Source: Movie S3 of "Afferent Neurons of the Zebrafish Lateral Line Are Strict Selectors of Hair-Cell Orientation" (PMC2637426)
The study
Neuromasts, the small sense organs on the fish's skin, hold hair cells of two opposite orientations. Hair cells on either side of a line of mirror symmetry point in opposite directions, so position can predict orientation. The authors label single afferent neurons in living larvae and image which hair cells they contact, normally and after hair cells are killed and grow back.

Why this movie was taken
It follows one neuromast during hair-cell regeneration. The larva carries the SqET4 transgene (GFP in hair cells, green) and one afferent neuron is labelled with membrane-targeted TdTomato (HuC:mem-TdTomato, red). Hair cells were killed with neomycin (45 min; 250 µM according to the caption); filming starts 20 h after treatment. The live larva is held in agarose at 21°C; confocal z-stacks (0.8 µm steps, 40× objective) were taken every 5 min for 17 h. Single panel; no clock or scale bar is visible in the frames checked.

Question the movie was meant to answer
How do the neuron's endings behave over time while hair cells regenerate, and which hair cells, if any, do they contact?

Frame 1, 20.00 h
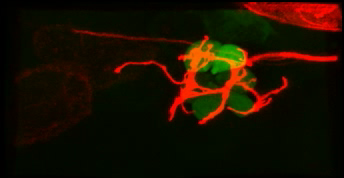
A neuromast is a small water-motion sensor: mechanosensory hair cells sit among support cells and signal through ribbon synapses at their bases onto afferent neurons, which carry the signal to the hindbrain. The hair cells come in two opposite orientations, and in other work each afferent contacts mostly one of them. Neomycin kills hair cells but generally spares support cells, whose progeny divide to form new hair cells, often as oppositely oriented sister pairs. The movie tests how one neuron's endings behave as its targets are replaced, and whether they settle on particular cells.

At 20 h, regeneration is already under way. A handful of cells express the SqET4 GFP reporter, strongly in a group on one side of the neuromast and weakly in cells on the opposite side. The dim cells are probably younger, though depth could contribute, and I cannot exclude that some bright cells survived the drug. The neuron has kept its axon and a branched arbor. Its endings form a dense knot over one bright cell, while other branches pass around the dim cells or end freely beyond the cluster, as if exploring. Overlap in a flattened stack does not prove contact, and hair-cell orientation is not visible here, so lasting association will be the better evidence.

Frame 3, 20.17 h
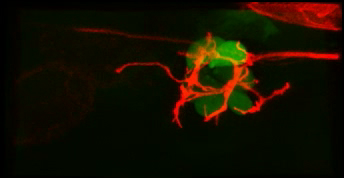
The afferent is actively sampling its surroundings: within ten minutes its finest endings change while its main branches hold their course. Beside one dim cell on the weakly expressing side, a curved twig shortens and then disappears. The neighbouring terminal, pointing away from the cluster, first pushes out a thin tip and then ends in a small fork. The branch running along the same dim cell sprouts two fine twigs, one over the cell and one away from it. Growth toward and away from hair cells suggests exploration rather than directed targeting so far.

Such speed fits actin-driven, filopodium-like protrusions, while microtubules probably stabilise the thicker branches; neither is labelled here. The knot over the bright cell now looks looser, but mem-TdTomato also dims in nearby skin, so I would not call this withdrawal. GFP-positive cells keep their number and arrangement, so the endings are remodelling much faster than their targets.

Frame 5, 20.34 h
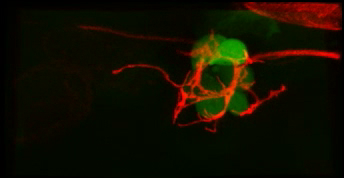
The afferent keeps exploring through rapid turnover, losing some sprouts while launching longer ones elsewhere. The forked terminal beyond the cluster withdraws to a single tip. The neighbouring branch along the dim cell first nearly loses its outward twig, then within about five minutes sends a thin process roughly one cell width toward that terminal, plus a hooked twig into space without GFP-positive cells. A short bud on a main branch also lengthens into a fine twig over the neuromast centre.

Such bursts fit actin-driven filopodia, probably too brief to build mature synapses. The dim cell now has several fine twigs along its edge, so local sprouting there is increasing, but the outward growth argues against simple attraction to it. Over the brightest cell, a curled ending shortens steadily, so strong GFP alone does not hold an ending in place. The GFP-positive cells keep their arrangement, and the main branches largely persist.

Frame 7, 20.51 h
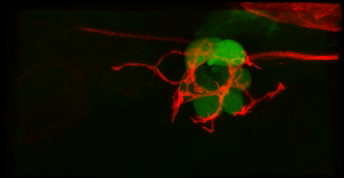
The afferent is still searching, and even its longest sprouts prove temporary. The thin process that had grown from the dim cell's edge toward the outlying terminal withdraws within about five minutes. The hooked twig beside it lengthens into a near-closed loop, then shortens again. Over the brightest cell, an ending sweeps across much of the cell and is gone at the next time point, so even an ending that reaches a strongly GFP-positive cell need not stay. The twig over the neuromast centre also shortens.

The largest gain comes last: an arched process now spans from the long free branch to the bright group's flank, where a short stub had pointed outward. The stub probably extended to meet the branch, though a side branch growing back would look the same; meeting in projection does not show fusion.

Main branches and GFP-positive cells keep their arrangement, fitting a stable scaffold that sends out short-lived probes, with no hair-cell preference yet evident.

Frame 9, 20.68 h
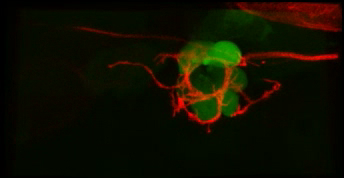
The afferent gives up one long reach and consolidates another, now around a hair cell. The arched process to the long free branch is still extended at first, then breaks off within about five minutes, leaving a short forked stub on the bright group's flank. That retreat supports the stub having grown out to meet the branch, and argues against lasting fusion.

On the weakly expressing side, the branch along the dim cell's outer edge sends a thin process toward the neighbouring terminal. The process then thickens, so neurite now appears to encircle that cell in projection. The hooked twig below it shrinks to a stub, and a new short twig reaches over the adjacent dim cell. Extra membrane or a second neurite joining the first could explain the thickening; microtubule entry would be a guess.

This is the first sign that sprouting may favour a young hair cell, but wrapping is not a synapse, and persistence must be tested. GFP-positive cells keep their number and arrangement.

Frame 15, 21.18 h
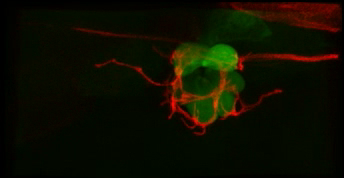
The afferent now holds its ring around one dim hair cell while building a second around its neighbour, so local association is beginning to outlast random probing. The first ring persists for the full half hour. On the adjacent dim cell, the short twig extends across to the outlying terminal's base by about 20.85 h, thickens and stays. A second neurite then appears along that cell's outer edge, nearly enclosing it in projection.

Elsewhere turnover continues: a process at the arbor's lower corner extends, then withdraws; twigs over the centre come and go; the forked stub beside the bright group dwindles. The long free branch creeps outward, whereas the opposite terminal loses its terminal hook and thins.

Adhesion or hair-cell signals may be stabilising neurites that meet young cells, though gaps between cells could simply guide them. Neither contact nor synapses are resolved. GFP-positive cells remain, but one in the bright group now shows more of its body toward the centre, probably by shifting or tilting.

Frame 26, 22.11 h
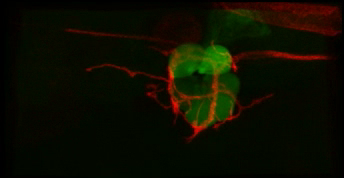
The afferent keeps both young hair cells enclosed while its fine endings go on turning over, so the wrapping has now lasted about another hour. The branch between the two dim cells persists and looks straighter and more compact, while the crossing branch above them changes from a loose mesh to a thinner strand, perhaps by bundling and pruning neurites. Twigs over the dim cells are replaced from one time point to the next, so the frame outlasts its probes.

Beyond the cells, a forked process grows out by 21.52 h and is largely withdrawn by 21.95 h. On the arbor's opposite flank, an arch forms near the long branch's base, then opens into free, branched endings.

A curved ending also appears over the brightest cell by 21.35 h and remains, though its course changes. This weakens my suggestion that young cells are favoured. The bright cells' inner ends carry small GFP-rich spots facing the centre, probably their apices. No cell is visibly added or lost.

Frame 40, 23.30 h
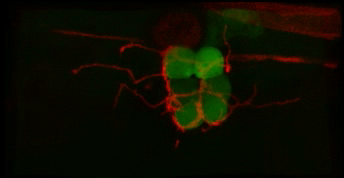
The afferent is separating into two behaviours: a stable frame around hair cells and long, mobile probes beyond them. Both young cells stay enclosed for another 70 minutes. Fine twigs crossing their faces are mostly gone by 23.13 h, leaving neurite concentrated along their borders, which fits selective stabilisation there, though the clefts between the rounded cells could also guide it.

Exploration moves outward rather than stopping. The opposite terminal sends out a thin, long process by 22.88 h, along with an arched side branch that shortens again by 23.30 h. A process beside the bright group retracts, then regrows longer with a hooked tip, and sprouts at the brightest cell's outer flank give way to one long filament. The spike below the young cells also withdraws; a small piece there at the end may be shed membrane or a process with a faint neck.

Over the brightest cell, the curved ending I thought had stayed is lost, and a diagonal strand appears later. Hair-cell number appears unchanged, and synapses remain untested.

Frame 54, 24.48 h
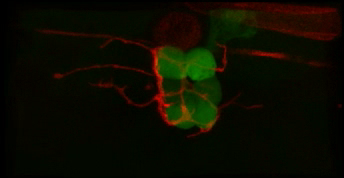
The afferent is reinforcing its stable frame while pruning or redirecting most of its free probes. Neurite still encloses both young cells, now for over three hours in total. The tangle on the flank of one shrinks to a short spur by 23.72 h, and a continuous strand runs between the columns of cells, from the bright pair down between the young pair. Short twigs still sprout from this frame, so it is maintained but not static.

The frame follows borders of cells of every brightness, which weakens a preference for young cells; adhesion or grooves between cells could produce it. A difference between the two columns is emerging instead. Over the brightest cell and the dim cell below it, the area covered by neurite falls by about a third, with one strand rerouted, while coverage holds in the column beside the main bundle. Tilt of the cluster could contribute.

Outside, the longest thin process beyond the young cells makes a last reach at 23.47 h, then shortens steadily, and the filament beside the brightest cell folds into a hook. On the opposite flank, one process straightens and lengthens slightly. Loss of unanchored processes fits selective stabilisation at cells, though synapses remain untested. Hair-cell number appears unchanged.

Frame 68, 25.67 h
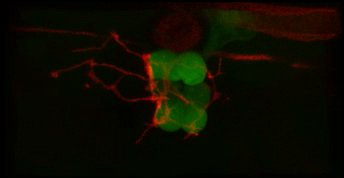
The afferent is now remodelling the frame itself, so I should correct my picture of a stable frame: its position lasts, but its strands do not. Beside the dim cells between the bright and young pairs, the thick outer neurite shifts inward from about 24.9 h and loosens into a fine mesh by 25.24 h, probably by unbundling. Neurite around the outer young cell narrows into a denser tangle, and part of it now overlies cell bodies rather than borders; shifting cells could contribute.

Free probes behave differently from one another. Two side processes beyond the bundle meet by 25.24 h and form a loop that is still there at 25.67 h, longer than the earlier arch lasted, though projection cannot show adhesion. A new spike sprouts below the young cell. On the opposite flank, the forked process first shortens, then reappears along a dim cell's outer edge, almost reaching the brightest cell's neurite.

Hair-cell number appears unchanged; neurite persists around the cells while individual contacts, if real, are still being revised.

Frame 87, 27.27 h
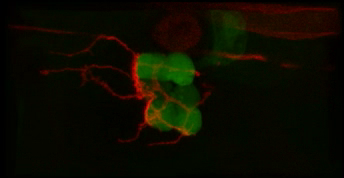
The afferent is consolidating neurite inside the cluster while most of what it sends outside stays provisional. The tangle over one young cell first splays into fine twigs, then resolves by 27.27 h into cleaner strands with a small closed ring. The ring may outline part of a cell or a small dim cell. The strands bordering the young pair also become more continuous, which fits bundling and pruning. Across the bright pair, a transverse strand lasts the whole interval, so bright cells too can keep neurite for over an hour and a half.

On the far flank, a process beside the brightest cell grows out until its tip reaches the thick neurite that is probably the neuron's own axon. It holds there in projection from about 26.2 to 26.6 h, then shortens and collapses to a knob by 27.02 h, so reaching a neurite was not enough to anchor it, if they touched at all. The neurite along the dim cell's outer edge swings away as a free spike, so that border was not held. The outer loop opens by 26.17 h and later appears to close again, arguing against firm adhesion. Below the young cells, two probes end up longer. The hair cells shift slightly relative to the skin; none is clearly gained or lost.

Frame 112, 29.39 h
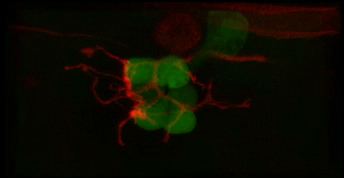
The afferent is moving neurite onto hair-cell borders, but even a long-held border can break suddenly. Across the bright pair, the transverse strand bows toward the cells' outer edge by about 28 h. The strand between those cells persists, joining others that outline the dim cell below more clearly by 29.05 h. Adhesion or tension along grooves could do this; synapses cannot be inferred.

Around the young cells, the strand between them remains, but the one along their outer side, still continuous at 29.30 h, is largely gone at 29.39 h, leaving a stub and a dense knot. Its membrane may have been drawn back into the knot, and a thin strand now crosses the cells instead. So a border associated with neurite for hours can lose it within about five minutes, and whether this is retreat or interruption cannot yet be told.

Outside, the free spike beside the dim cell grows into a long forked process, while processes on the opposite flank shorten, one ending in a swelling, and their loop is open by 28.29 h, further weakening firm adhesion. Hair-cell number appears unchanged.

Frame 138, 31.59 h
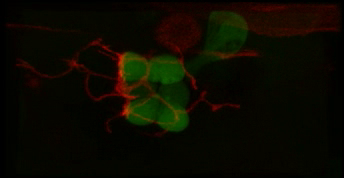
The afferent repairs the broken border within about 15 minutes, so the loss was an interruption rather than a retreat. The stub crosses one young cell's outer face and rejoins the strand between the pair by 29.64 h. The dense knot then thins, probably supplying some of the membrane, and the repaired strand lasts to 31.59 h. The junction slides onto the second young cell and briefly forms a small ring, so the course still shifts. Return to the same place suggests a local cue, either adhesion or the groove between cells. The strand between the bright pair also persists.

The young cells now taper to small paired GFP-rich tips at the neuromast centre, clear by about 31 h. These are probably apices, as expected of maturing hair cells.

Outside, the neurite beside the brighter pair and neighbouring dim cell breaks into beads by 30.15 h, regrows as a tuft, then resolves into one thicker process by 31.25 h. On the opposite flank a corner tuft comes and goes before another process reaches far outward, so exploration has not ended. Hair-cell number appears unchanged; synapses remain unresolved.

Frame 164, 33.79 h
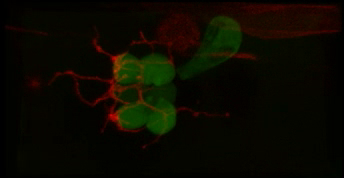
The afferent is concentrating neurite around cells on its arbor side while most outer probes shorten. The dim cell between the bright and young pairs becomes clearly ringed by 32.35 h and stays so, and the strand running between the cell columns thickens by the end. The bright cell beside the main bundle gains a crossing strand by 33.02 h, then several branches with small swellings. These could be forming terminals, but without a synaptic marker that is a guess.

The repaired border of the young pair is again rerouted: it thins and shifts outward along the nearer cell, still running toward the cleft, but no longer closes around the second cell by 33.79 h. A local cue may hold neurite there without fixing its course.

Beyond the brighter cells, two processes bridge from about 31.93 to 32.69 h, then separate, one later withdrawing as new twigs spread over the pair's outer side. One opposite loop opens, yet its neighbour persists throughout. Cluster hair-cell number appears unchanged; a tapered GFP-positive cell outside, its narrow end against the brightest cell, begins to draw clear of it, its identity unknown.

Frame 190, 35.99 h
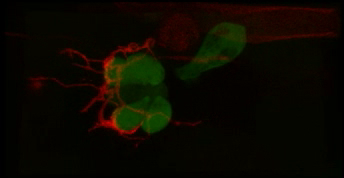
The afferent is drawing its inner frame back toward its main bundle as the hair cells apparently shift. The bright cell beside the bundle narrows from about 35.2 h, losing over a third of its visible width by 35.99 h while the pair's total width hardly changes. Its neighbour is therefore covering more ground, probably by tilting or sliding over it. The strand between them moves along with their border, as expected of adhesion or confinement in a groove. The ring around the intermediate dim cell does not hold: it shrinks into a narrow mesh by 35.65 h, leaving faint GFP-positive cell area outside the strand. Ringing is therefore not a lasting commitment to that cell.

In contrast, the nearer young cell gains neurite. The dense knot enlarges, and the outer strand, thin and shifting for most of the interval, thickens between 35.23 and 35.65 h into a broad band reaching the cleft. Thickening along a border already occupied fits reinforcement better than a fresh return. A ring then outlines part of the second cell.

Outside, the last persistent loop opens by 34.55 h, one side reaching farther out while the other shortens. Beyond the bright pair, twigs resolve into a thick, curled process. No hair cell is clearly gained or lost.

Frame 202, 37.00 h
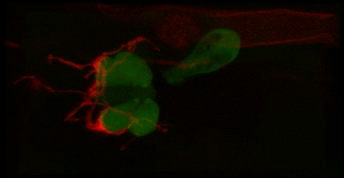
The afferent ends the 17 hours with its neurite concentrated on the column of cells beside its main bundle. Of the young pair, the nearer cell stays fully ringed, with a thick outer strand and a dense knot whose stray spike is gone by about 36.3 h. On the farther cell, the thin ring opens by 36.66 h and becomes short forked branches over the cell's face, while the probe beyond it shortens markedly by 37.00 h. The bright cell beside the bundle carries the densest mesh, although its visible area is narrowing as the larger cell appears to cover its neighbour. The larger cell is almost bare, as is the dim cell below it.

If the columns hold oppositely oriented sisters, this could reflect selection of one orientation. Position beside the bundle could explain it equally well, and neither orientation nor synapses are visible.

Outside the bright pair, the curled process straightens into one strand but puts out a thin hooked tip by 36.83 h, and the opposite forked process becomes a single stout one. Hair-cell number appears unchanged. The arbor is still exploring even as its strands stay on one side.

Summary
A lateral-line afferent gathers synaptic input from mechanosensory hair cells, so after neomycin it must find replacements for lost targets. This neuron kept its axon and arbor while hair cells regenerated. From 20.0 to 20.5 h, its fine sprouts grew and withdrew within minutes, both over and away from hair cells, probably as actin-driven filopodia. From 20.68 h, neurite surrounded one young, dim cell in projection, then its neighbour. Until about 22 h it covered both columns of cells almost equally. By 24.5 h it had thinned over the brightest cell and the dim cell below it, and it then stayed mainly on the column beside the main bundle to the end. The young pair's outer border broke at 29.39 h, was rejoined by 29.64 h, and thickened around the nearer young cell between 35.23 and 35.65 h. The young cells held their GFP while the other cells lost roughly a third to two thirds of theirs, and they gained tapered tips at the neuromast centre; both fit maturation, though depth could contribute. Outer probes never stopped turning over, and six hair cells stayed visible, none clearly gained or lost.

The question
Partly answered. The endings explore continuously, while the arbor as a whole goes from both columns (to about 22 h) to mainly one (from 24.5 h). The best candidates for contact are the cells beside the bundle: the bright one, which carries the densest neurite from about 31 h, and the nearer young cell, still ringed at 37.00 h. The dim cell between them lost its ring by 35.65 h. The farther young cell keeps a few strands; the other two far cells end almost bare. The authors' 3-D reconstruction of this neuromast, which best matches about 35 h here, also shows neurite wrapped around the bundle-side cells. In other work each afferent terminal serves one orientation (PMC5997450), so one-sidedness could reflect that choice, but nearness to the bundle or tilt of the organ could explain it too. Neither orientation nor synapses are visible, and in other work few appositions with young hair cells' basal projections became stable synapses (PMC6067750).

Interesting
One-sidedness arose within about two and a half hours, with no hair cell visibly lost. Retraction from cells of the wrong orientation is possible; the change is well supported, its cause is not. A bundle-orientation marker, or a second afferent in another colour, would test it.

The broken border was repaired in about 15 minutes. A lasting adhesive cue could recall neurite, or the groove, or unlabelled support cells that terminals approach in other regenerating neuromasts (PMC7612129), could guide it. Synaptic markers in single optical sections, and laser removal of one young cell, would help separate these.

The bright pair rearranged from about 35.2 h, one cell apparently covering its neighbour while neurite followed their border. Cells may move and carry endings with them, but tilt is possible; moderate confidence. Three-dimensional tracking would tell.

A GFP-positive cell outside the cluster already tapered to the neuromast's edge by 24.48 h and stood clear of it, club-shaped, by 34.7 h. A skin cell becoming an ionocyte is a guess: such cells enter neuromasts, usually in pairs (PMC11528218), whereas this single cell separates, partly because the cluster drifts. Ionocyte markers would test it.

